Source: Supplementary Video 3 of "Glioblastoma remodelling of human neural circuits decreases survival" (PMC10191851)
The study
The authors use brain recordings from patients, tumour biopsies and cell cultures to ask how glioblastoma cells and neurons affect each other. Tumour regions were classed by magnetoencephalography as having high (HFC) or low (LFC) functional connectivity with the rest of the brain, and cells were cultured from each.

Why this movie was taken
It is one of three live co-culture movies (HFC cells, LFC cells, and LFC cells with TSP-1). Here, patient-derived LFC glioma cells labelled with RFP (red) were added to an organoid of human neurons labelled with GFP (green), made from WTC11 iPS cells by NGN2 induction and differentiated for 14 days. Recombinant human thrombospondin-1 (TSP-1), a secreted protein known to promote synapse formation, was applied at 5 µg/ml. Single panel; spinning-disc confocal, 10× objective. The methods state one image every 10 min for 6 h from the start of co-culture, but the file has 73 frames, so the frame interval is uncertain. No clock or scale bar is visible in the frames supplied.

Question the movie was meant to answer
With TSP-1 added, how are the LFC glioma cells distributed relative to the neuron organoid, and does this change over time?

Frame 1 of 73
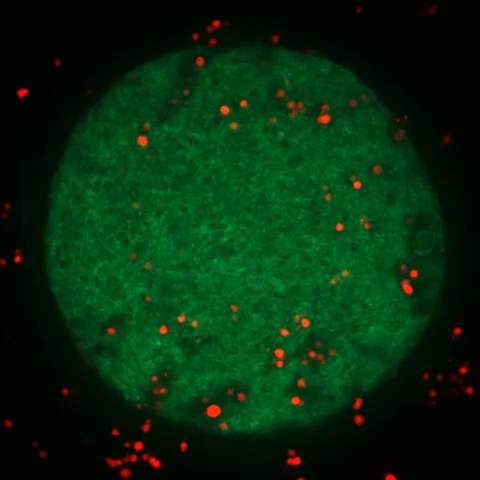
The neurons have packed into a compact, round organoid: their GFP fills a continuous mesh of cell bodies and fine neurites, with a few poorly labelled pockets near the rim that may be gaps or areas of weakly expressing cells. NGN2 drives iPS cells rapidly toward excitatory neurons, so at 14 days this is probably a young, glutamatergic network still building synapses. In other work, glioma cells extend thin processes among neurons, receive synaptic input from them and respond to secreted neuronal factors. TSP-1, normally released largely by astrocytes, promotes synapse formation through the neuronal receptor α2δ-1 and also binds CD47 and integrins, so it could act on neurons, on glioma adhesion and motility, or on both. The experiment asks whether adding it changes how LFC glioma cells associate with the organoid.

The RFP-labelled glioma cells now look newly seeded: nearly all are rounded, single or in small clumps, without resolvable processes. Many already overlie the organoid, while others lie in the surrounding medium, with a loose group just beyond one edge. The overlap alone does not show invasion. Cells may simply have settled on the surface, and the dimmer ones could be deeper, out of focus or weakly labelled. This scatter is the baseline for judging later recruitment or entry.

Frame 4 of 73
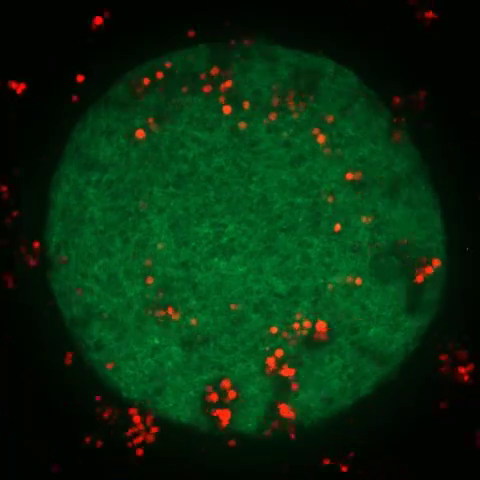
The glioma cells are gathering onto the organoid's margin and sticking to one another. The loose group that lay just beyond one edge reaches the rim within a single frame and then tightens into a cluster, while scattered cells over the nearby margin merge into several clumps. More cells also collect over the opposite margin. The fastest cells cover several cell diameters per frame while still rounded, so settling, rolling or fluid drift probably carries them more than crawling does. Cell–cell adhesion would then hold them together; clumps also form away from the organoid, so neuronal contact is not required. TSP-1 could aid adhesion, but this movie alone cannot show that.

Several cells farther in barely move, so they are probably already attached, and the centre stays sparsely occupied. The low-GFP pockets shift and accompany some glioma clumps, so they are probably shadows of overlying cells, not fixed gaps as I suggested earlier. Invasion remains unproven.

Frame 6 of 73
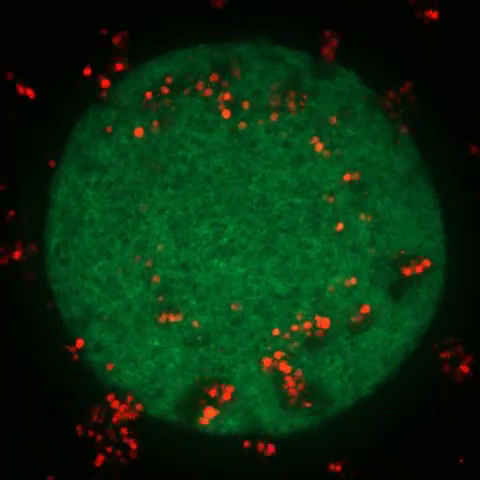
The glioma cells are still arriving and joining up, while those already on the organoid hold their places. Near one margin, a clump and an inner cluster that were separate become a continuous band within one frame and stay joined, as expected if rounded cells stick on contact. The group just outside the adjacent rim gains many cells but remains loose, and new clumps appear beside the opposite rim. A clump also appears over the organoid in one step, then shifts only slightly, probably because it was carried in and then caught on the surface.

That clump brings a GFP-poor patch that shrinks in the next frame, too quickly for neurons to be lost and replaced, so this supports shadowing. Other patches extend beyond the RFP cells, perhaps cast by out-of-focus or unlabelled cells. Farther in, cells barely move and the centre stays sparse. The cells remain rounded, without resolvable processes, so this looks like attachment and aggregation; neither active invasion nor a TSP-1 effect is yet evident.

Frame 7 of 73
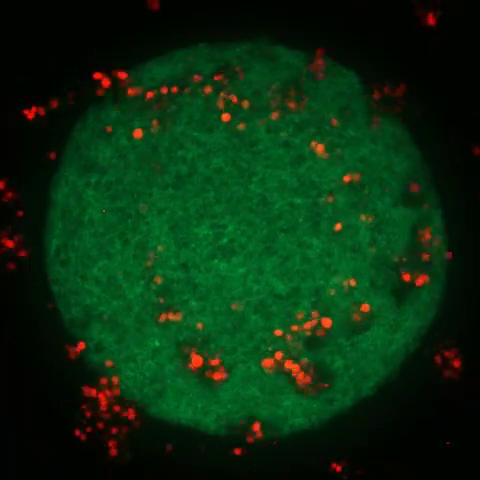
The glioma cells are still converging on the organoid from several sides, and some clumps slide across it before settling. The clump over one margin shifts inward within one frame, its leading bright cells moving several cell diameters and changing places with their neighbours, yet it stays together and its cells stay rounded. Weakly attached aggregates rolling or being carried would explain this better than crawling. So my earlier statement that cells on the organoid hold their places applies only to those farther in, which again barely move.

The GFP-poor patch leaves with the clump and the margin beneath regains signal, while new dark patches accompany glioma cells newly seen at another margin. This strengthens the shadow explanation and suggests these cells lie between the neurons and the objective, not within the tissue.

Outside, a small group reaches the rim and other cells form a chain leading onto it. Recruitment is clear, but a curved well bottom or fluid movement could also funnel cells inward, so it cannot yet be credited to neuronal attraction or TSP-1.

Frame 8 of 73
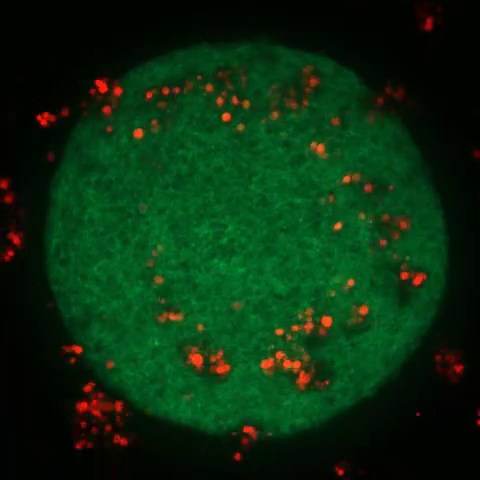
The glioma cells are still being gathered inward, but the marginal cells now behave in two ways: some slide freely and others hold. Along one side, a loosely spread group shifts several cell diameters toward the centre in one frame, and a clump that straddled the upper rim is now fully over the organoid. A nearby pair next to the sliding group hardly moves, as if already anchored. Contact with the surface therefore does not guarantee firm attachment, perhaps because adhesion through integrins or other receptors takes time to mature. The sliding cells remain rounded, which still favours passive transport over crawling.

The GFP-poor patch beneath the moving group largely disappears, while the one beside the stationary pair persists, again fitting shadows.

Outside, a small cluster drifts closer to the rim, but the large loose group near the opposite lower edge rearranges and pulls slightly back from it. Approach is thus uneven, and cells farther in stay put, with no visible processes or clear entry.

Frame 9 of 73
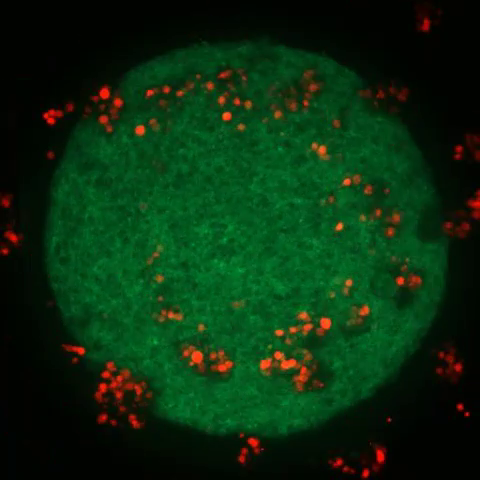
The glioma cells keep arriving in groups. The large loose group that had pulled back from the lower edge now moves several cell diameters inward and straddles the rim, meeting a cell that seems to have stayed put there, so its retreat in my last note was only temporary. The group travels together, but its rounded cells remain loosely packed, which suggests weak cohesion and shared drift or rolling. The neuronal GFP drops out under its leading edge, and another notch appears where a new clump nears the opposite margin, most simply shadowing again.

New clumps also approach from other sides, while most cells already over the organoid barely move, apart from small regrouping. They form an incomplete ring around a sparse centre. One guess is that cells roll down a curved well into the narrowing space beneath the organoid and stop where it nears the floor. That would explain both ring and shadows without invasion, or any TSP-1 effect.

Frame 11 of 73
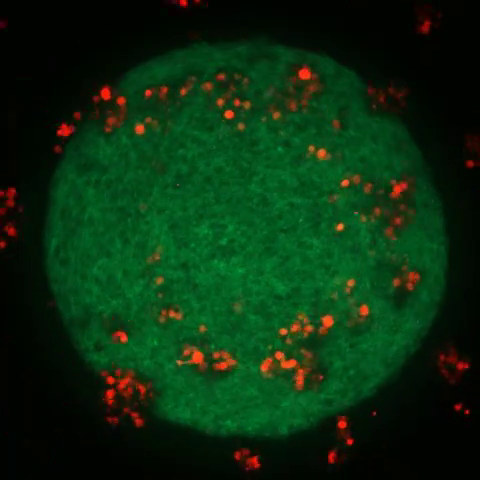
The glioma cells are still being carried inward and then caught, and new arrivals stop where others already sit. The group beside the notched right margin crosses the rim in one frame and joins the cells over that flank, then shifts only slightly. Its GFP notch clears at once, consistent with shadowing. A bright clump new at the upper rim lands among dimmer cells there one frame later, and the small group beside the large lower-left cluster also crosses inward. The large cluster itself stays at the rim, only rearranging and tightening a little.

This fast-then-stalled movement fits rolling into a narrowing space, as I guessed, but sticking to already anchored glioma cells would stop arrivals there too. The centre stays sparse, so the ring is thickening rather than spreading inward. One cell in a lower clump now has a thin extension, possibly a first process, though a single frame cannot exclude a neighbouring cell or debris. Entry into the tissue remains unproven.

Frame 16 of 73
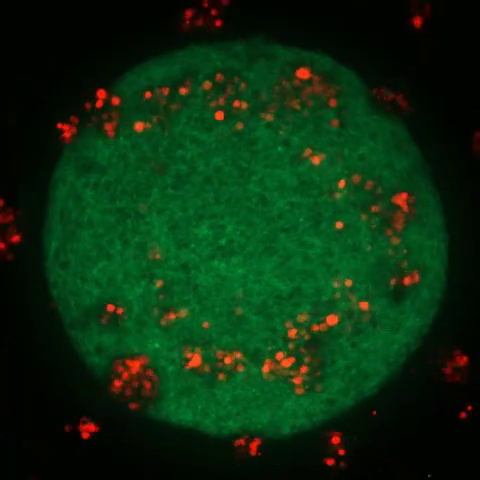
The largest glioma group is compacting into a rounded aggregate while its cells change places, and it now creeps a couple of cell diameters inward over the lower-left rim instead of jumping. Its loose cells draw together frame by frame and many of the brighter ones end up on its inner side. Strengthening cell–cell adhesion, perhaps cadherin-mediated, could explain this, with rolling adding to the reshuffling. GFP drops beneath it as it advances, again fitting shadow. On the right flank, scattered cells also condense into a tighter column.

Supply from outside continues unevenly: one clump closes on the lower rim and another appears outside the lower left in the last frame, whereas one that entered at the top stalls short of the organoid.

The thin extension I noted persists for a few frames, shortening, then is no longer distinct. That makes a transient process more plausible, though debris remains possible. Inner cells stay nearly still and the centre sparse, so cells are consolidating at the margin without clear invasion.

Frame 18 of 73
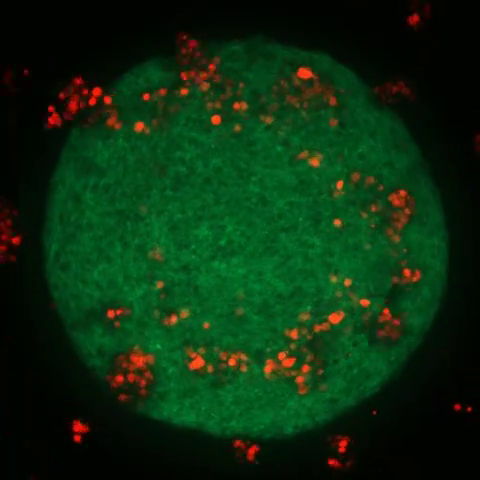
The glioma cells are still being delivered as whole groups, and the ring is thickening where it was already occupied. The top group that had stalled moves again, reaching the rim and then overlapping the cells just inside it, so its stop was only a pause. On the right, a group shifts slightly inward, then crosses the rim in one step; GFP falls beneath it, again fitting shadow. These groups travel nearly intact while still rounded, which favours passive carriage of loosely bound aggregates.

At the upper-left margin, newly arrived cells bridge an outer clump and the cells at the rim, forming one continuous mass. Its outer and rim cells then shift slightly away from the organoid, so cell–cell cohesion, or drift, can locally outweigh attachment to neurons.

The large lower-left aggregate edges inward but becomes less round and looser, so the compaction I described is reversible and probably reflects weak adhesion plus rolling. Deeper cells barely move and the centre stays sparse, giving no clear sign of invasion.

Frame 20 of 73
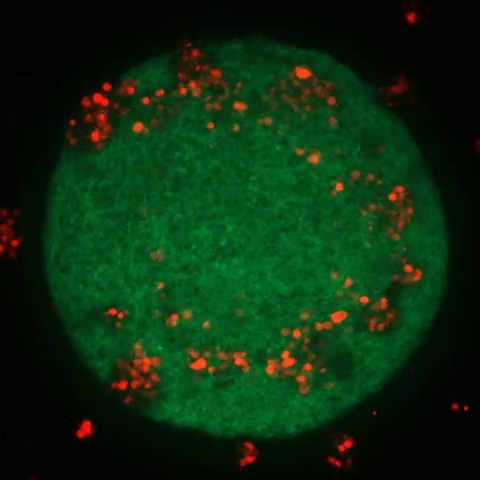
The glioma cells that had been pulled outward at the upper-left margin now swing back onto the organoid, so that shift was temporary. The mass barely advances at first, then in one frame moves several cell diameters inward and regroups into a tighter column along the rim. Nearby cells just inside hardly move. The newcomers therefore probably roll as a loosely bound group while their neighbours stay anchored; active contraction of the aggregate is possible, but the cells are still rounded and show no processes.

GFP falls beneath the relocated mass, again fitting shadow. A new dark patch beside the lower-right cells has almost no RFP in it, which suits unlabelled or out-of-focus cells better than sudden neuronal loss.

On the lower right, a small group moves inward and nearly meets its neighbours, while the lower-left aggregate loosens further. Outer groups mostly reorganise without landing, and the centre remains sparse, so the cells are still consolidating at the margin without clear invasion.

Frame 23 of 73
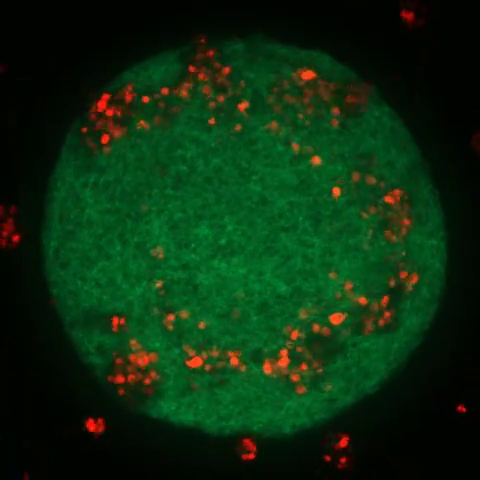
The glioma cells are still being captured at the margin, and separate groups there are closing into a more continuous arc. The upper-left mass no longer jumps: it creeps inward over three frames, draws together and nearly meets the line of cells leading to the top group. Drag from attachments to neurons or anchored glioma cells probably slows it, though rolling in a tightening space would look similar.

By contrast, a dim group outside the upper-right rim stays put for one frame, then crosses quickly and slows beside cells already there, repeating the fast-then-caught pattern. A small clump at the lower left also compacts.

The RFP-poor dark patch at the lower right shifts toward nearby glioma cells and shrinks while GFP returns behind it, favouring a moving shadow over neuronal loss. At its edge, a dim RFP strand about three cell diameters long appears at frame 22 and is still there at frame 23. This may be a glioma cell spreading or sending out a process.

One round inner cell near the upper-left mass shrinks to about half its area over two frames and leaves small bright fragments. Other inner cells keep their brightness, so a general focus shift does not explain this; the cell has probably collapsed or died, though it could have detached. The centre stays sparse, without clear invasion.

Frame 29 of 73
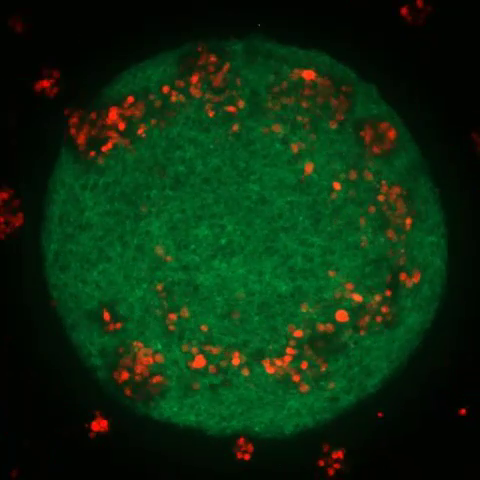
The glioma cells are still reaching the organoid as ready-made aggregates, and those already at the margin now act as a trap for newcomers. A group first seen outside the upper-left rim touches the resident mass one frame later, then slows sharply and merges with it over three frames while the residents barely shift. Rapid carriage followed by glioma–glioma adhesion fits this best, although crowding alone could also stop it. A round cluster at the upper right instead crosses the rim onto a less occupied stretch and stays coherent. GFP falls beneath both groups, again fitting shadow.

Within the upper-left mass and the top group, some cells now look elongated, and a cell in the small lower-left clump does too. They may be starting to spread on neurons or on each other, but overlapping round cells could look the same. Another group approaches at the upper left, while several outer clumps only rearrange. The ring thickens and the centre stays sparse, so recruitment still outpaces any detectable inward spread.

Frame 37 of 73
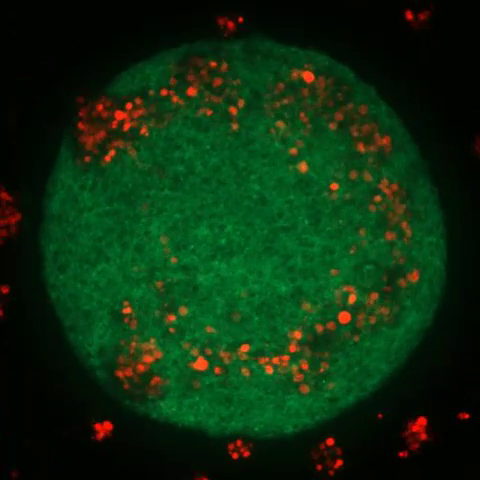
The glioma cells are shifting from arriving to settling in, and at least one may now be reaching out over the neurons. From about frame 34 a faint, thin RFP strand joins a hook-shaped cell at the inner edge of the upper-left mass to a dim RFP body some three cell diameters farther in, and it is clearer by frame 37. The dim body was already there at the start of this interval, so either cell could have sent out the strand. It is a good candidate for an exploratory process or a cell-to-cell contact, though one at the surface would look the same as one entering the tissue.

The mass itself absorbs the approaching outer group, which makes contact within a few frames, then tightens slightly inward. The round upper-right cluster does the opposite, opening out and joining its neighbours, probably as contacts with adjacent cells and substrate loosen its cohesion. The small lower-left clump stays put, then steps inward.

Several cells that looked elongated in the upper-left mass and top group are round again, so overlap probably explains part of the spreading I suggested. The hook-shaped cell and the strand on the lower right keep their elongated forms, however, so some spreading is likely real. The centre stays sparse, and no TSP-1 effect can be isolated.

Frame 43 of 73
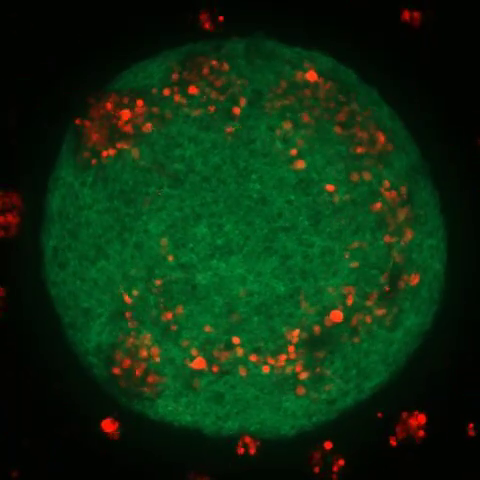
The glioma cells on the organoid are moving from passive carriage to spreading and probing. No new group lands, and most attached cells shift by about one cell diameter or less, yet more of them lose their round outline. Along the right flank, several cells become elongated or irregular, and a thin strand appears between neighbours there. Fine tips also extend from cells at the lower left and below the top group. Seeing this at separate sites makes cell overlap a weaker explanation, so adhesions have probably matured enough for actin-driven protrusion.

The faint strand from the upper-left mass reaches farther: the dim body it led to fades, and by frames 42–43 the strand curves on toward a second dim inner cell. This fits a slowly extending process, perhaps following a neurite. The large bright cell and some neighbours edge inward, but organoid movement or settling could also do this.

Outside, one clump rounds into a tight ball, again showing cohesion without neuronal contact. The protrusions could be on the surface or inside the tissue, so invasion remains unproven. Untreated LFC cells in the companion movie also extend thin processes, so protrusion does not require added TSP-1.

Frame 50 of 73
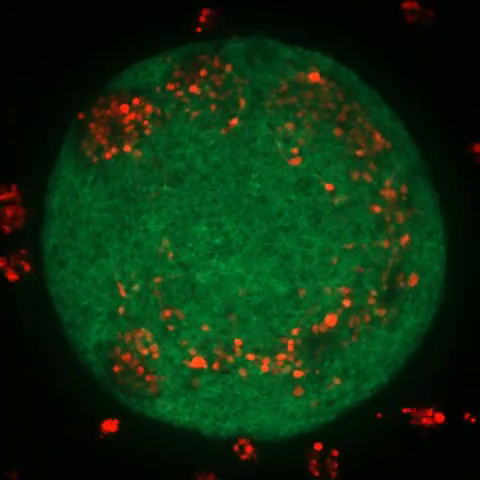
The glioma cells on the organoid now mostly hold position and put out processes, as expected once adhesions can support actin-driven protrusion. On the right flank, an elongated cell lengthens into a thin horizontal strand reaching toward its neighbours, while a cell farther in gains a fine tail. Below the top group, one cell moves inward by almost two cell diameters within about four frames, toward a fine-tipped neighbour, leaving a tapered profile there. This resembles crawling more than the earlier jumps, although the two could simply overlap. At the lower left, elongated cells edge slightly outward, so movement is not uniformly toward the centre.

The upper-left mass keeps its place but becomes ring-like around a darker core, probably through internal rearrangement. Its faint inner strand is changing hands: the part next to the mass thins away, while the far part brightens and forks beside the dim inner cell, which loses its round outline. That inner cell is therefore probably extending a process of its own.

A new group appears outside the left margin, but none lands, so recruitment has largely paused. Most cell bodies stay marginal and the centre sparse: the cells are probing the neurons, without demonstrable entry or an isolable TSP-1 effect.

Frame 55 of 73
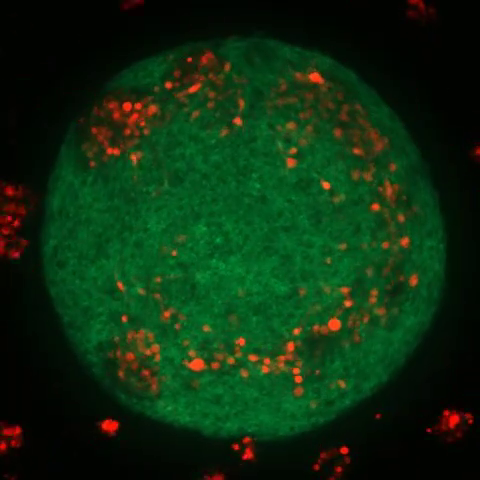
The glioma cells resume arriving while attached cells reshape, so the recruitment pause I described was temporary. The group outside the top reaches the rim in one frame, is over it by the next, then stays beside the resident top group: again fast carriage followed by capture.

A cell in that top group changes from round to elongated. At the inner edge of the upper-left mass, another gains a tapering tail toward the sparse centre, a strong sign of active protrusion. On the right flank, the horizontal strand fades and shortens as its cell rounds up. At the same time a beaded line of dim RFP along that flank becomes a continuous strand, several cell diameters long, running between round cells. Some processes therefore seem exploratory and reversible while others consolidate, though focus could hide or reveal them.

Near the lower margin, one cell lengthens and then resolves into two similar round cells, possibly a division, or a neighbour sliding out from overlap.

Outside, two left-hand clumps join and the lower-right one compacts, again without neuronal contact. Most cell bodies remain marginal, with no clear entry.

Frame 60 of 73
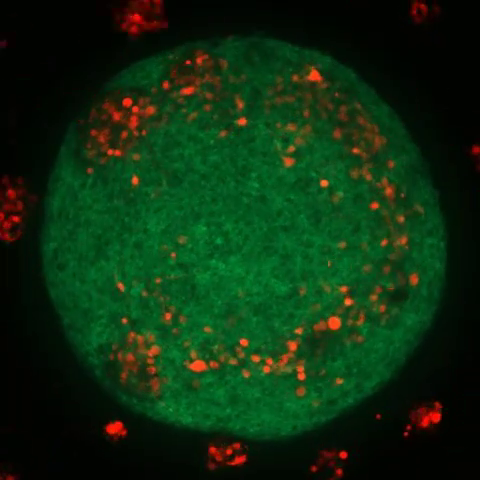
At least one glioma cell now seems to crawl over or among the neurons. The cell at the inner edge of the upper-left mass lengthens along the line of its earlier tail. Within three frames its bright body lies nearly three cell diameters nearer the sparse centre, then it stops and rounds up. Its neighbours barely shift, so drift or organoid movement fits poorly. Extending a leading process and then pulling the body after it, probably by actomyosin contraction, fits better, as glioma cells do in other settings. A dim cell remains near the starting point, so a second, overlapping cell could have contributed.

Elsewhere, some protrusions come and go: a bright upper-right cell becomes angular and pointed, and the elongated cell in the top group shortens. Others last: the forked strand of the dim inner cell beside the upper-left mass and the long strand on the right flank both persist.

Outside, two lower groups join and the lower-right clump tightens and edges inward, while a large aggregate stops beyond the top rim. No new group lands. One cell moving inward does not establish tissue entry or a TSP-1 effect.

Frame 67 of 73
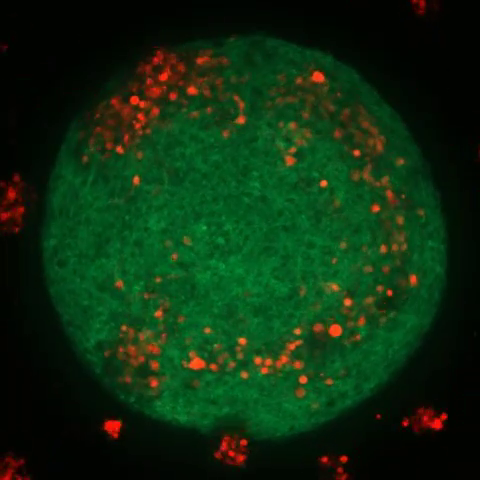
The glioma cells at the upper-left margin now close into a continuous arc because a ready-made aggregate lands in the gap between resident groups. It had only paused beyond the top rim: it crosses in one frame, then slows and joins both neighbours over the next few. The residents barely shift, which again fits fast passive carriage followed by glioma–glioma adhesion. A lower clump makes a similar step but is held at the rim, where the neuronal GFP dips beside it, probably in shadow.

The cell I described as crawling stays put, so its advance was a brief burst. A faint thread ahead of it becomes clearer and by frame 66 runs up to its body, so this is probably a new process, pointing onward and away from the mass it left. Below the top group, a curved strand now links to a round cell and persists for several frames, suggesting protrusion, whereas the pointed upper-right cell rounds up.

Faint linear neurites beside the upper-left mass stand out more; glioma traction could align them, but focus could too. The centre remains sparse, without demonstrable entry.

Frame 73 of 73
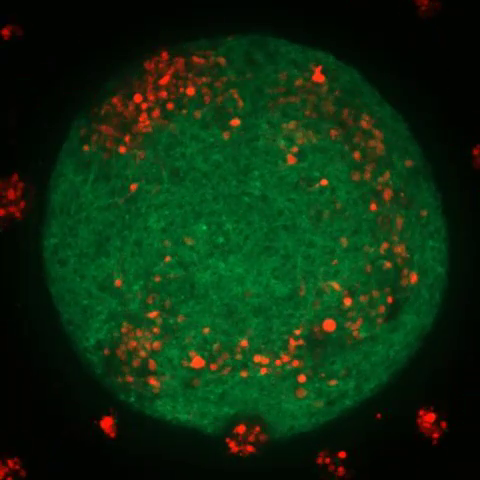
The attached glioma cells end the movie holding their places and probing with processes, while the last aggregates outside are still being drawn in. The cell that advanced earlier now moves again: between frames 69 and 72 its body shifts nearly one cell diameter toward the oblique process extending ahead of it. Extension, pause and renewed advance behind a leading process fit saltatory crawling. An isolated round cell on the opposite flank also gains a curved tail that persists. Such polarised shapes fit actin-driven protrusion. Others fluctuate: the bright upper-right cell alternates between round and pointed. The round cell below the top group separates from its curved strand, so the link I reported may have been overlap.

The clump held at the lower rim creeps inward and straddles it, its GFP notch travelling with it, again fitting shadow.

Overall, the LFC cells went from scattered and rounded to a dense marginal arc with a sparse centre. Recruitment and attachment are clear and late protrusion is likely. Overlap in this view cannot prove tissue entry. Untreated LFC cells also form a marginal ring, cast shadows and put out processes; more RFP accumulates here, but more cells were present from the start, so TSP-1 cannot be credited from these movies alone.

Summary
The neurons form a compact, stable organoid that works as an adhesive target, while the LFC glioma cells adhere both to it and to one another. If the file spans the stated 6 h, frames are about 5 min apart; at 10 min they would span 12 h.

At frame 1 the glioma cells are rounded and scattered. By frame 9 (about 40 min on the 6-h scale) they have gathered into clumps, many of them near the margin. Their fast, rounded movement suggests settling, rolling or fluid carriage. Through frames 20–37 (1.6–3 h) newcomers slow beside resident cells and thicken a marginal arc, probably held by cell–cell and cell–neuron adhesion. One inner cell shrinks and fragments at frames 21–23.

The first thin strands appear at frame 22 and around frame 34; from about frame 43 (3.5 h) more attached cells become irregular and extend processes, some reversible and some lasting, probably actin-driven. One cell apparently crawls nearly three cell diameters inward between frames 55 and 58 (about 4.5–4.8 h), pauses, and advances again at frames 69–72 behind a new leading process. Aggregates still land at frames 61–67, and one straddles the rim at frame 73. GFP loss beneath arriving clumps is best explained by shadowing, not neuronal death.

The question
With TSP-1 present, the LFC cells' distribution clearly changes: from scattered (frame 1), through separate clumps (frames 9 and 20), to a dense but incomplete arc overlapping the organoid's outer region (frames 50 and 73). The share of RFP area in view that overlies the organoid rises from 62% to 81%, mostly by frame 20, and the RFP area over it grows about 2.6-fold. The centre stays sparse, and several aggregates remain outside. Late processes and one probable inward migration suggest active interaction with the neurons.

In the untreated LFC movie the RFP area over the organoid grows about 1.9-fold, and the overlying share rises to 80% by frame 4 but ends at 62%, partly because new aggregates gather outside. The HFC share rises from 52% to 79%. Higher final overlap with TSP-1 is therefore consistent with the authors' report that it promotes integration. But this movie starts with about twice the RFP area of the untreated one, and there is one organoid per condition. The proportion of overlying cells in the inner part of the disc is no greater with TSP-1 (28% falling to 23%, against 19% rising to 33% without it). Sliding inward, shadowing, a peripheral ring and thin processes all occur without added TSP-1. The movie therefore does not show that TSP-1 caused the redistribution, nor establish tissue entry, because this view cannot separate cells on, beneath or inside the organoid. Replicates with matched cell numbers and depth measurements are needed.

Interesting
1. Glioma cells accumulate in an arc around a sparse centre, and the untreated LFC and HFC cells also stay mainly peripheral. This favours a shared cause: cells may be caught where the organoid curves toward the well floor, or the marginal neurons may be more adhesive. The pattern is clear, the cause uncertain. Z-stacks, inert beads of similar size and flat neuronal cultures would separate these.

2. Some aggregates loosen over the organoid (one between frames 29 and 50), while several outside stay compact. Neuronal contact may compete with glioma–glioma cohesion, as when a droplet wets a surface. I am moderately sure of the difference, less of the mechanism, since gravity could flatten clumps. Blocking cadherins or integrins, with and without TSP-1, while tracking aggregate spread in 3D would test it. CD47 is a further candidate, since blocking its interaction with TSP-1 reduces glioblastoma cell invasion in other work (PMC6408502).

3. One cell apparently extends, advances, pauses, sends out a new leading process and advances again (frames 55–73), suggesting saltatory migration, perhaps along neurites. Confidence is modest because cells overlap and only one did this clearly. Faster 3D tracking with sparse membrane and neurite labels, plus myosin II inhibition, would test it.

